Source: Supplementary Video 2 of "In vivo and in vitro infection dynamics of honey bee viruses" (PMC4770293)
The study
The authors give mixtures of honey bee viruses to caged, newly emerged bees and to AmE-711, a continuous cell line derived from honey bee (Apis mellifera) embryos. They measure the amount of each virus over time and watch the cultured cells for visible effects.

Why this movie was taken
It is the untreated negative control for the cell culture work. The opening title card reads "Honey bee cells (untreated negative control)", 2014. No virus mixture was added. The cells are unlabelled and shown in greyscale transmitted light (it looks like phase contrast, but the paper does not name the method), so brightness does not report any marker. There is one panel. A label at lower right gives "(-)", for the negative control, and the day; the last usable frame reads day 3.5. What day 0 refers to, the frame interval and the scale are not stated. In the cell experiments generally, cultures were kept at 28 °C after treatment; whether this applies to the filming is not stated.

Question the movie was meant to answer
How do AmE-711 cells look and behave over several days when no virus mixture is added, including their shape, attachment, movement and division?

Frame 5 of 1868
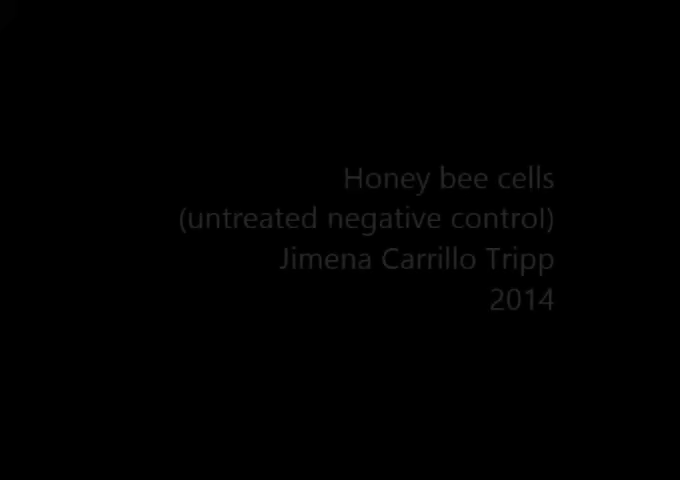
The system is AmE-711, a continuous line of honey bee embryo cells growing as a culture that receives no virus mixture. Earlier work describes the line as strongly adherent, mainly spindle-shaped, fibroblast-like cells [PMC10107357], with rounded, refractile cells seen in mitosis [PMC3720946]. In adherent cells generally, adhesions linked to actin hold such shapes while the cytoskeleton extends and retracts processes. The line doubles in about four days at 32 °C [PMC3720946], so a few days may give about one division per cell or fewer.

The experiment asks what this baseline looks like. Bee viruses such as Israeli acute paralysis virus are positive-strand RNA viruses that take over the host's translation machinery, and in this line they can cause visible damage and death. Rounding or detachment in treated cultures can be blamed on added virus only if untreated cells stay spread and attached over the same period. "Untreated" need not mean virus-free: AmE-711 carries a persistent deformed wing virus infection, reported to cause no overt damage in later cultures of the line [PMC10107357].

The state of the culture cannot be judged yet, because the frame holds only the title card naming the untreated negative control. Density, shape, attachment and health must wait for the first view of cells.

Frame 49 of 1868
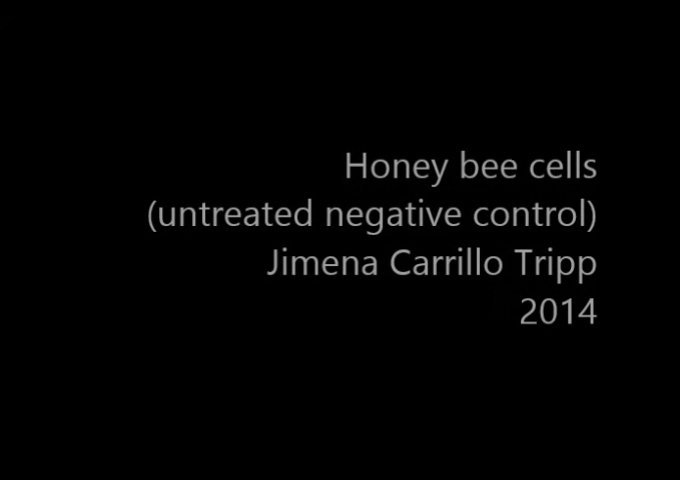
The culture has not come into view yet, so this interval says nothing about how the AmE-711 cells are behaving: only the title card naming the untreated control is shown, and it is now fading out. No time in the culture can be read from it either, because no day label has appeared.

When the cells do appear, the first view will set the reference for everything after it. The useful things to record are how many cells are spread and how many are rounded, and how crowded they are. A rounded cell at that point would be ambiguous: it could be preparing to divide, not yet spread, or dying, possibly under the covert deformed wing virus load. Only its later fate, respreading as two daughters, flattening as one cell, or blebbing and detaching, would separate these.

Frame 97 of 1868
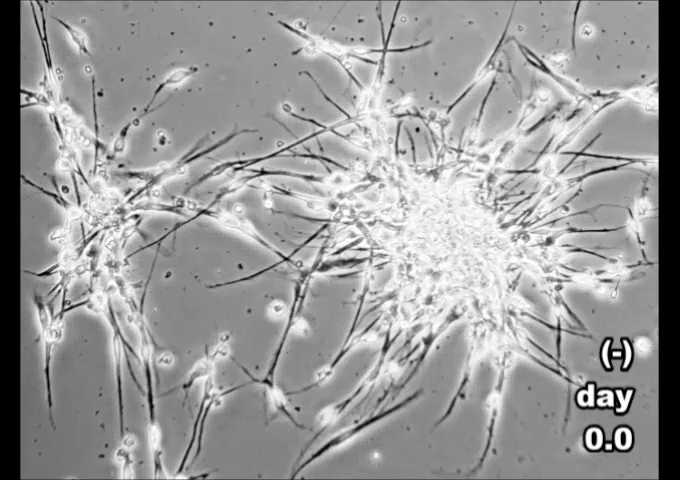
The AmE-711 cells begin as an attached, crowded but very uneven culture. A dense, probably multilayered mound sends elongated cells outward like spokes, a looser cluster lies beside it, and spindle cells bridge the two across mostly bare dish. Long, flat processes reaching onto the dish imply working adhesions. Stronger attachment between cells than to the dish could produce such mounds, as could local division, and one view cannot separate them. The mound's glare hides its individual cells.

While the label stays at day 0.0, the network holds its layout and no division is clear. Loosely held round cells move most: one drifts toward the mound and comes to rest near a process, another drifts across bare dish toward the left cluster, and others leave, so they were probably floating. Beyond the mound's lower side, a spread cell at the edge of view rounds up quickly, within about a quarter of an hour at the label's pace. It could be losing adhesion, entering mitosis or dying. At the mound's outer fringe, a small bright body appears beside a rounded cell and becomes teardrop-shaped with a thin tail, perhaps a tethered cell starting to spread. Rounded cells are therefore part of the untreated baseline, with health still undetermined.

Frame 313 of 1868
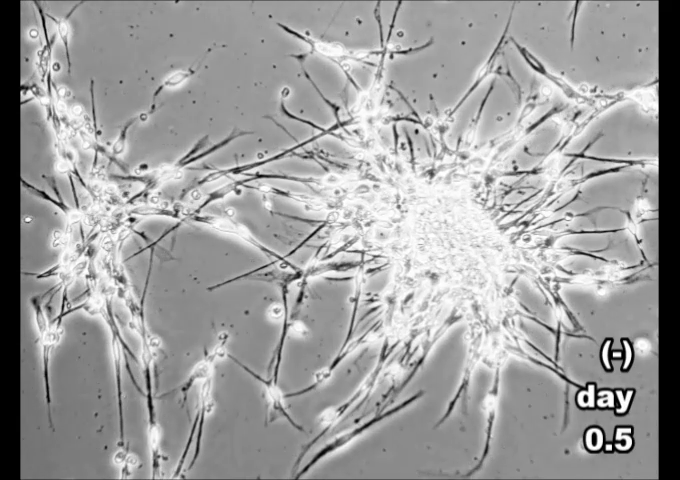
The untreated AmE-711 cells remain attached over roughly the first half day, and they remodel their processes within a network whose layout hardly changes. At the junction where the bridging cells meet the mound's fringe, a cell sends a thin process onto bare dish, and its base broadens into a faint triangular sheet. This is probably actin-driven protrusion that new adhesions hold in place. Higher on the fringe, a fairly straight process bends into a hook as the round body at its tip moves outward and the tip lengthens after it. The end is therefore mobile, following its contact, and the shaft has not simply slackened. Near the left cluster, a spindle cell shifts toward the neighbouring strand and reorients.

The round cell that was drifting toward the left cluster reaches the strand below it early on and is held there, still round, so attached cells can catch floating ones. The two bright rounded cells below the junction neither divide, flatten nor leave, so rounding can last for hours without obvious death. I see no clear division. The small teardrop-shaped body at the mound's fringe is no longer evident, so my suggestion that it was starting to spread is unsupported.

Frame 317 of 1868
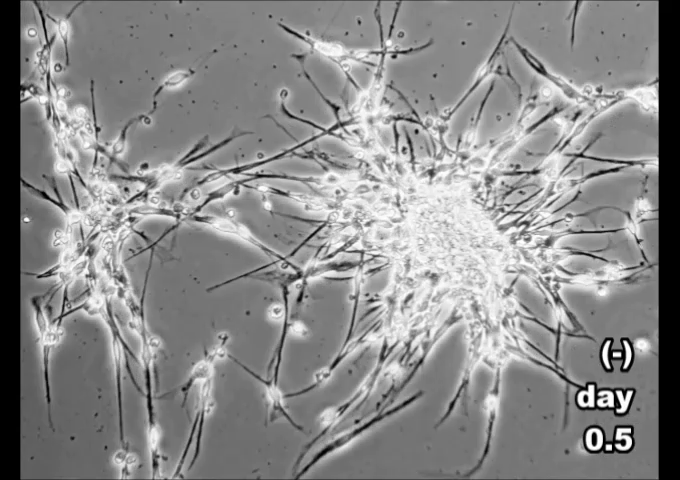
The AmE-711 cells hold their arrangement over this short interval, which is probably well under an hour given how slowly the day label advances. The spokes around the mound, the bridge to the left cluster and the hooked process all keep their shapes and end points, so their adhesions are holding and any remodelling is too slow to show here. The two rounded cells below the junction also stay put, neither dividing nor flattening. Only a few loosely held round cells around the left cluster shift slightly, which could be passive jostling as easily as crawling.

The whole view darkens, dish included, so the mound's dimming is an exposure change and not thinning or cell loss. With less glare, the mound's core shows a fine, closely packed texture. That fits the earlier suggestion of piled-up cells, but individual cells still cannot be separated, so their health and any division inside remain unknown.

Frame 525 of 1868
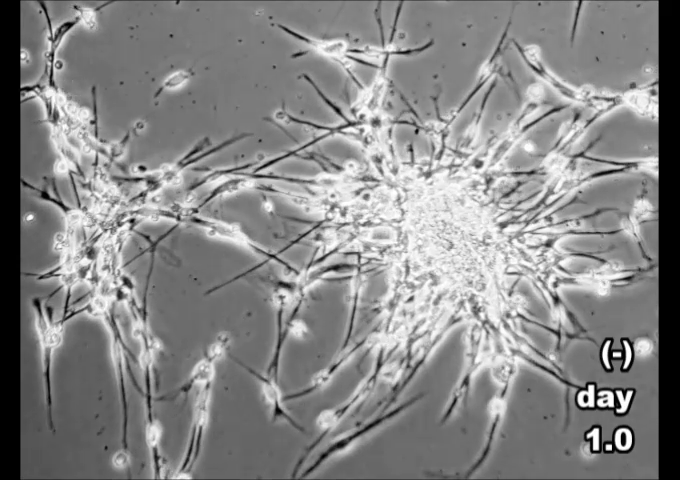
The AmE-711 cells keep their network attached to day 1.0 while its edges reorganise through retraction and capture. At the junction, the triangular sheet I described narrows and draws in, so its adhesions were short-lived. One of the two rounded cells below touches the adjoining process, then moves up to the junction within an hour and stays there; its neighbour barely shifts. The mover may have crawled, or been pulled by the process. Either way, it was not permanently inactive.

The isolated spindle cell above the left cluster shortens its long processes early and loses its link to the cluster, yet remains attached. The spindle cell that had moved to the left strand rounds its body and moves off again, and a cell of that strand stretches out after it in a curve. Higher on the mound's fringe, the hooked process straightens as its round tip shifts back. Another rounded cell emerges into a gap in the fringe and later settles back against it.

By about day 0.7, a round, translucent body with smaller bodies inside stands out on the mound's lower fringe, and it then enlarges. It may be a swollen, vacuolated cell or a small hollow clump. Local rounding, retraction and swelling thus occur without added virus, with no widespread detachment and no clear division.

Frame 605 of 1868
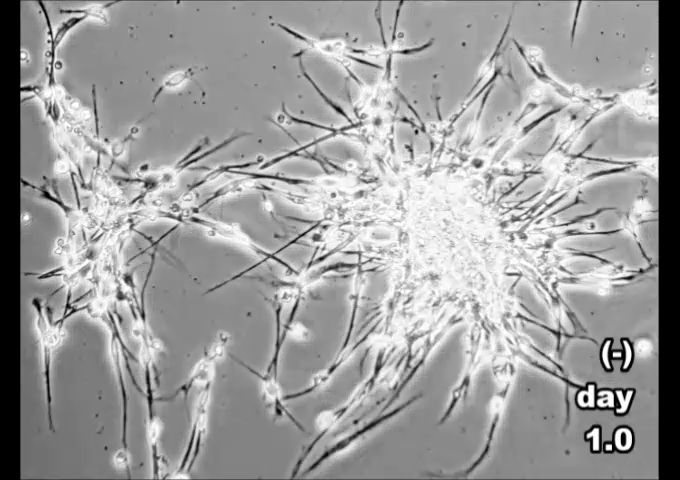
The AmE-711 cells stay attached while processes keep probing at the mound's edge, so this is turnover within a stable network. On the fringe facing the upper group of spindle cells, one process lengthens across bare dish until its tip meets or closely approaches a neighbour's. This fits actin-driven extension followed by new contact, though whether an adhesion forms cannot be seen. The isolated spindle cell also sends out a thin, curved, knob-ended process on its side away from the left cluster, so it still protrudes after losing its link. Below the probing fringe, the process that had straightened bends again at its end, leaving the small round body beside it, so its tip is still only weakly held.

The translucent body on the lower fringe stays round while the bodies inside it change arrangement, so its contents are probably mobile in fluid. A bright round body in a gap on the mound's far side disappears early, with no spread cell or fragments left there. It was probably floating, although detachment is possible. The two rounded cells at and below the junction remain in place. I see no clear division or widespread rounding. The mound's stronger glare accompanies a brighter dish, so it is no evidence of growth.

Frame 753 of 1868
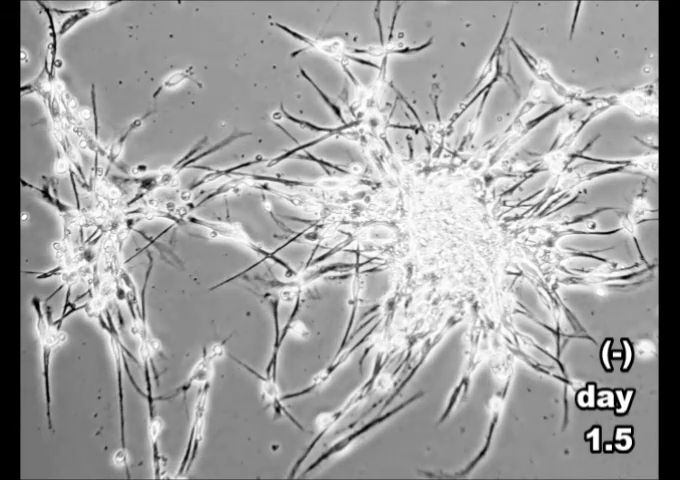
The AmE-711 cells remain attached at the day 1.5 label, and their processes keep extending and withdrawing without the network breaking up. On the mound's fringe, the process that had reached toward the upper group of spindle cells draws back, leaving clear dish between the tips, so last interval's approach did not become a lasting bond. Meanwhile, a cell at the edge of the left cluster elongates toward the isolated spindle cell and narrows that gap, though contact is uncertain. Both changes fit a shifting balance between actin-driven protrusion, contractile pull and weak adhesion at the tips.

A bright cell already lying among the lower spokes becomes more compact and round during the interval. It did not arrive from elsewhere, so it may be losing adhesion or rounding before division; only its later fate can tell. The two older rounded cells at and below the junction stay put without dividing, and I see no clear division or widespread detachment.

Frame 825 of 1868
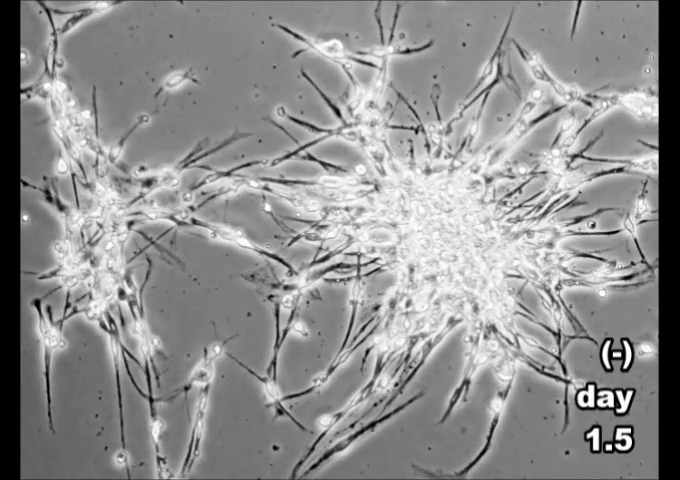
The AmE-711 network stays attached through the day 1.5 label, while one of its longest free processes is withdrawn. A straight process that ran from the mound's fringe past the junction onto bare dish first thins at its far end. Its dark shaft then recedes steadily toward the mound, trailing a fine fibre, until almost nothing is left after about three and a half hours at the label's pace. The order fits a tip that lets go and a cell that reels the process in by actomyosin contraction while the fibre marks its last adhesions; breakage would have left a stranded fragment, and none is seen. Beside the junction, a thin sheet still spreads onto the dish, so local protrusion continues.

The cell at the left cluster's edge still points its round-tipped process at the isolated spindle cell, but clear dish remains between them, so no lasting contact has formed. The rounded cell among the lower spokes and the two older ones near the junction neither divide nor flatten, which argues against imminent mitosis without proving damage.

Round bodies become distinct across the mound almost together, late on, as focus appears to shift; this is not evidence of widespread rounding or division.

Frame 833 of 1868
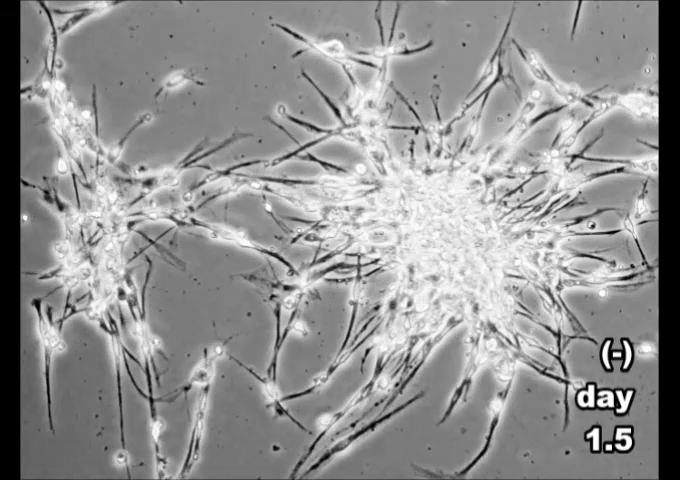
The AmE-711 network holds its attachments over this short interval, probably less than half an hour judging by the pace of the day label. The spokes, the bridge and the triangular cell sheet on the mound's lower fringe keep their shapes and end points, so their adhesions are bearing the load and any turnover is too slow to show. The rounded cells near the junction and among the lower spokes neither divide, flatten nor detach.

The round-tipped process at the left cluster's edge shifts very slightly, with clear dish still separating it from the isolated spindle cell; this is at most minor probing by a weakly held tip. A bright round body on open dish at the far edge of the left cluster stays where it was without spreading, so it is held to the dish and not floating.

The mound's round bodies become less distinct again together, which supports my reading that a focus shift, not rounding, had revealed them.

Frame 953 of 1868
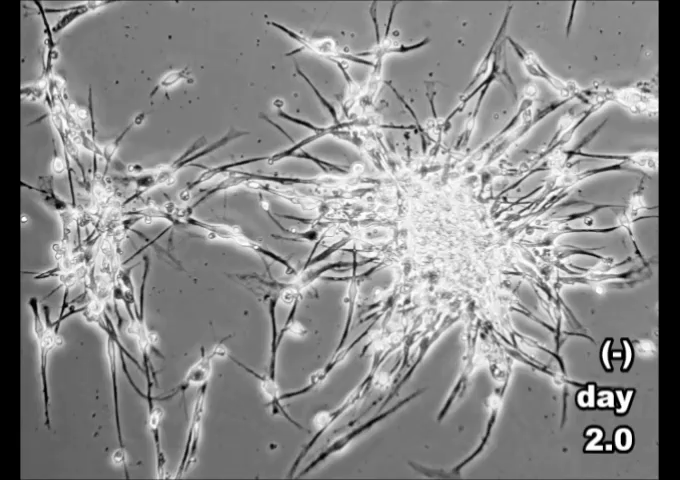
The AmE-711 cells keep their network attached to day 2.0, with the same spokes, bridge and left cluster, so remodelling stays local at the process tips. On the mound's upper fringe, a process that ended in a small rounded lobe now ends in a little flat fan, which later sends a fine filament sideways over bare dish. The fan widens before the view sharpens, so this is probably true actin-driven spreading at a tip testing the dish. The round-tipped process at the left cluster's edge still shows no secure link to the isolated spindle cell, which remains attached.

A small round body appears in the gap beside the mound, near the curved process below the junction, and wanders there without spreading. It probably came loose from the mound or floated in. The older rounded cells near the junction and among the lower spokes persist without clear division.

The mound's edges suddenly resolve into many dark, elongated cells, but the left cluster sharpens at the same time, so this is refocusing, not thinning or outward migration.

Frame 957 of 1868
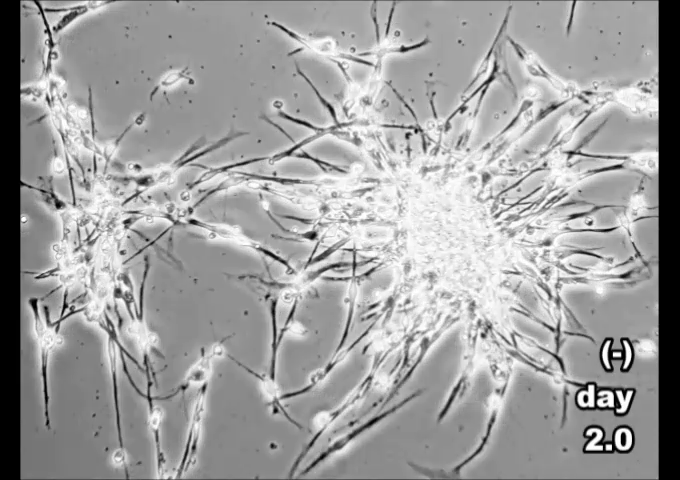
The AmE-711 cells hold their arrangement over this short interval, about a quarter of an hour at the label's pace, with no clear extension, retraction, division or detachment. The mound's spokes, including the branched strand and the free-ended processes on its lower side, keep their shapes and end points, so their adhesions are still bearing whatever tension the cells exert. The rounded cells near the junction and among the lower spokes also stay put, and the round-tipped process at the left cluster's edge still stops short of the isolated spindle cell.

The thin sheets at the junction and near the left cluster keep their outlines, as do the small fan on the mound's upper fringe and its side filament. Their adhesions therefore last at least this long. The whole view brightens and the mound glares more, which makes these thin sheets look weaker against the dish without any withdrawal.

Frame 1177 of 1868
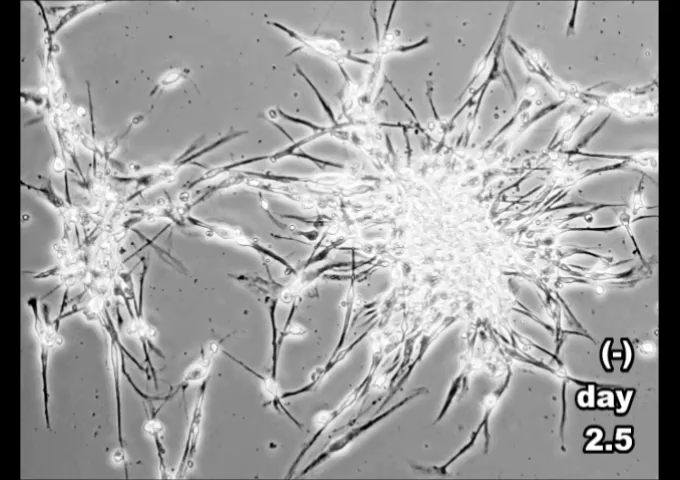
The AmE-711 network stays attached to day 2.5 while single cells reshape at its edges in opposite directions. Below the left cluster, a spindle cell in a vertical strand contracts into a rounded body soon after day 2.0 and loses its link to the strand above. Thin processes then probe the gap and build a fork reaching up again. Near day 2.3 a second rounded body stands out beside the first, and the pair ends side by side with a cleft between them. Rounding followed by two bodies is what division would look like, but a small round cell was already lying on this one beforehand, so the second may be that neighbour.

Other cells extend. The isolated spindle cell sends a fine strand that nearly reaches the round-tipped process. On the mound's far lower side, a thin process lengthens by about one cell body until it meets a speck on the dish, consistent with actin-driven extension. Nearby, the cell that ended in a broad fan now has a narrower foot and a side branch, probably redistributing its adhesions. The rounded cell below the junction has lowered into a lemon shape, so it is partly spread.

The translucent body on the lower fringe persists with moving contents, and the adjoining process bends around it; this is not evidence of viral damage. I see no widespread detachment.

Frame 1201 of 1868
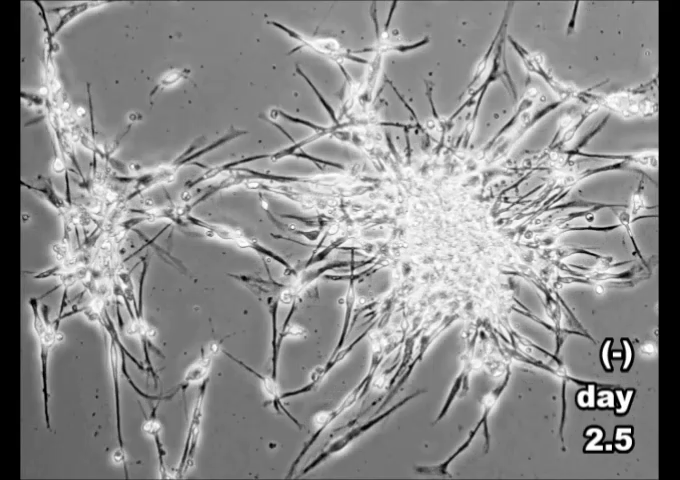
The AmE-711 network stays attached through this short stretch at day 2.5, with only slight adjustment at its most weakly held ends. Between the left cluster and the isolated spindle cell, the fine strand sent out by the isolated cell becomes beaded and shortens, leaving clear dish before the round-tipped process. Any contact was too weak to last, and the strand is probably being withdrawn as its tip adhesion releases. The spindle cell stays attached, so it does not depend on that link. On the mound's lower side, the branched cell's foot draws in slightly, continuing its earlier narrowing, probably as adhesions at its outer edge release.

The two rounded bodies below the left cluster stay pressed together, their processes still reaching toward the strand above. If they are daughters they have not yet respread, and if they are neighbours they remain bound to each other. The translucent body on the lower fringe also persists, with no visible bursting. The mound's reduced glare accompanies a darker dish, so it does not show cell loss.

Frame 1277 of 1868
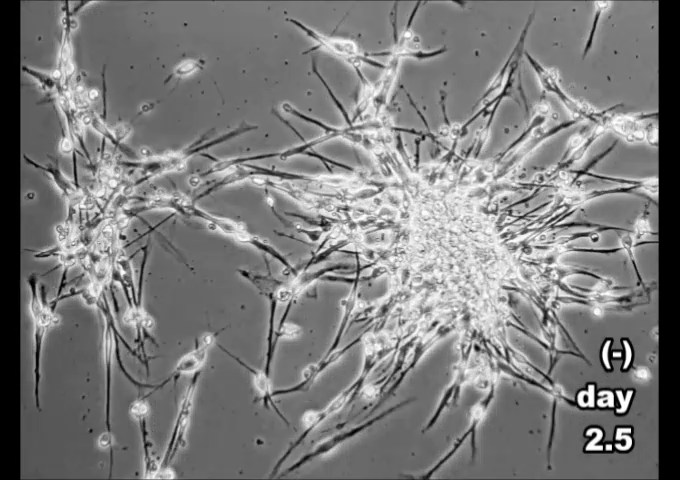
The AmE-711 cells keep their network attached at day 2.5, with only local protrusion and rounding. The isolated spindle cell lengthens a thin, curved process over bare dish on its side away from the left cluster. In the upper group of spindle cells, a rounded cell at the base of one of two diverging processes shifts out along it and becomes a bright, compact sphere, perhaps losing adhesion. Elsewhere the spokes and bridge hold their end points. Then, in a late step, the whole view turns about four degrees, dish specks included, so this is not cell migration. The dish or camera was probably disturbed. Cells keep the same neighbours and process shapes across the turn, and if the dish was what moved, their adhesions withstood the handling.

The rounded cell at the junction and the pair below the left cluster stay rounded, so prolonged rounding is still part of the untreated baseline. The round-tipped process still shows no secure link to the isolated spindle cell. The branched cell's foot now lies at or beyond the edge of view, so its narrowing cannot be followed.

The mound resolves into many small round bodies as its glare falls and the focus changes, supporting densely packed cells but not new rounding.

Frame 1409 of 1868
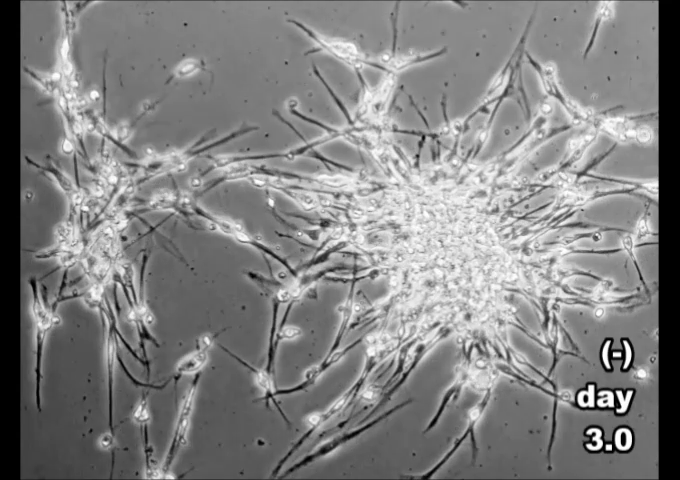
The AmE-711 network stays attached to day 3.0, while one long process is pulled in and rounded cells change shape. In the upper group of spindle cells, the process carrying the bright rounded cell withdraws in under an hour at the label's pace. Its end comes into view, and the round cell rides down with it into the body of the group, where it stays. This fits tip release followed by strong contraction, and the cell is kept, not shed. The neighbouring process stays extended.

Below the left cluster, the rounded pair draws out into two tapered lobes pointing toward the strand above, so both are partly respreading or being stretched through the renewed link. This makes death unlikely, but whether they are daughters or neighbours remains open. Rounding in this untreated culture can therefore be reversible, which matters when reading rounded cells after virus addition. The junction's dark sheet draws in slightly. At the far-fringe clump, a large round cell at its outer end shifts in against it late on.

The translucent body on the lower fringe loses its clear outline when the focus changes partway through; at the end a smooth pale bulge lies there without visible contents, so I cannot tell whether it emptied. I see no widespread detachment; the mound's broader glare is not evidence of growth.

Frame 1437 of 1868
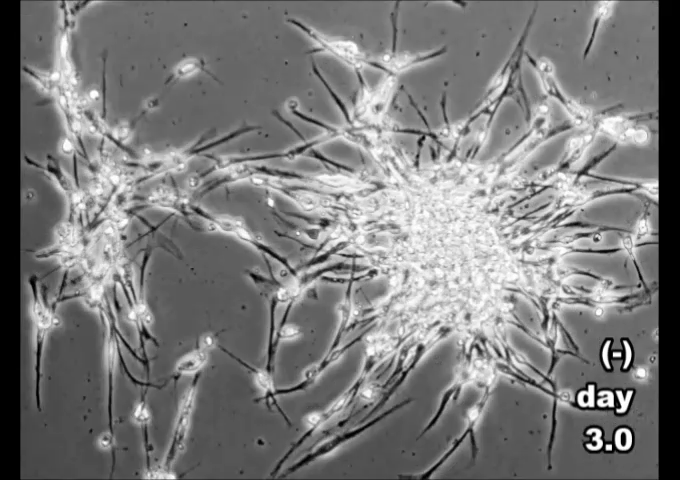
The AmE-711 network stays attached through this short stretch at day 3.0, probably an hour or two judging by the label's pace, and only free ends shift. On the mound's lower side, a curved free process reaches slightly farther over bare dish, consistent with slow actin-driven protrusion. The round-tipped process at the left cluster's edge also edges toward the isolated spindle cell, but no secure link is evident, so its tip is still probing.

The pair below the left cluster keeps its two tapered lobes and its thin links to the strand above, so its partial respreading is holding but going no further. On the mound's far fringe, a clump of round bodies shifts slightly inward, perhaps pulled by its strand.

The lower fringe shows only a bright, pale bulge where the translucent body lay; glare and exposure changes there prevent me from telling collapse from lost contrast. I see no clear division or widespread detachment.

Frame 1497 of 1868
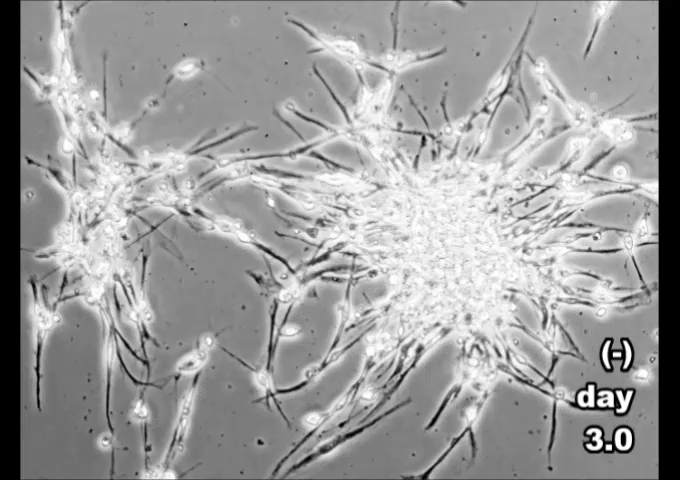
The AmE-711 network stays attached at day 3.0, but the clump on the mound's far fringe sheds one of its rounded cells. A large, smooth, bright cell holds its place at the clump's outer edge for most of the interval. Within about a quarter of an hour it is gone from there, and a cell of the same size and look lies just below on bare dish, where it stays. So quick a step after hours of holding suggests a weak attachment giving way, perhaps under the strand's pull noted earlier, rather than steady crawling. The cell neither fragments nor spreads, so its viability is unknown.

On the mound's lower side, the curved free process ends slightly short of its earlier reach, so its recent extension was probably not firmly anchored. The isolated spindle cell again sends a fine strand toward the round-tipped process. The pair below the left cluster stays compact and joined. Shedding of single cells may thus belong to the untreated baseline; I see no widespread detachment or clear division. The late brightening includes the dish and hides the mound's core.

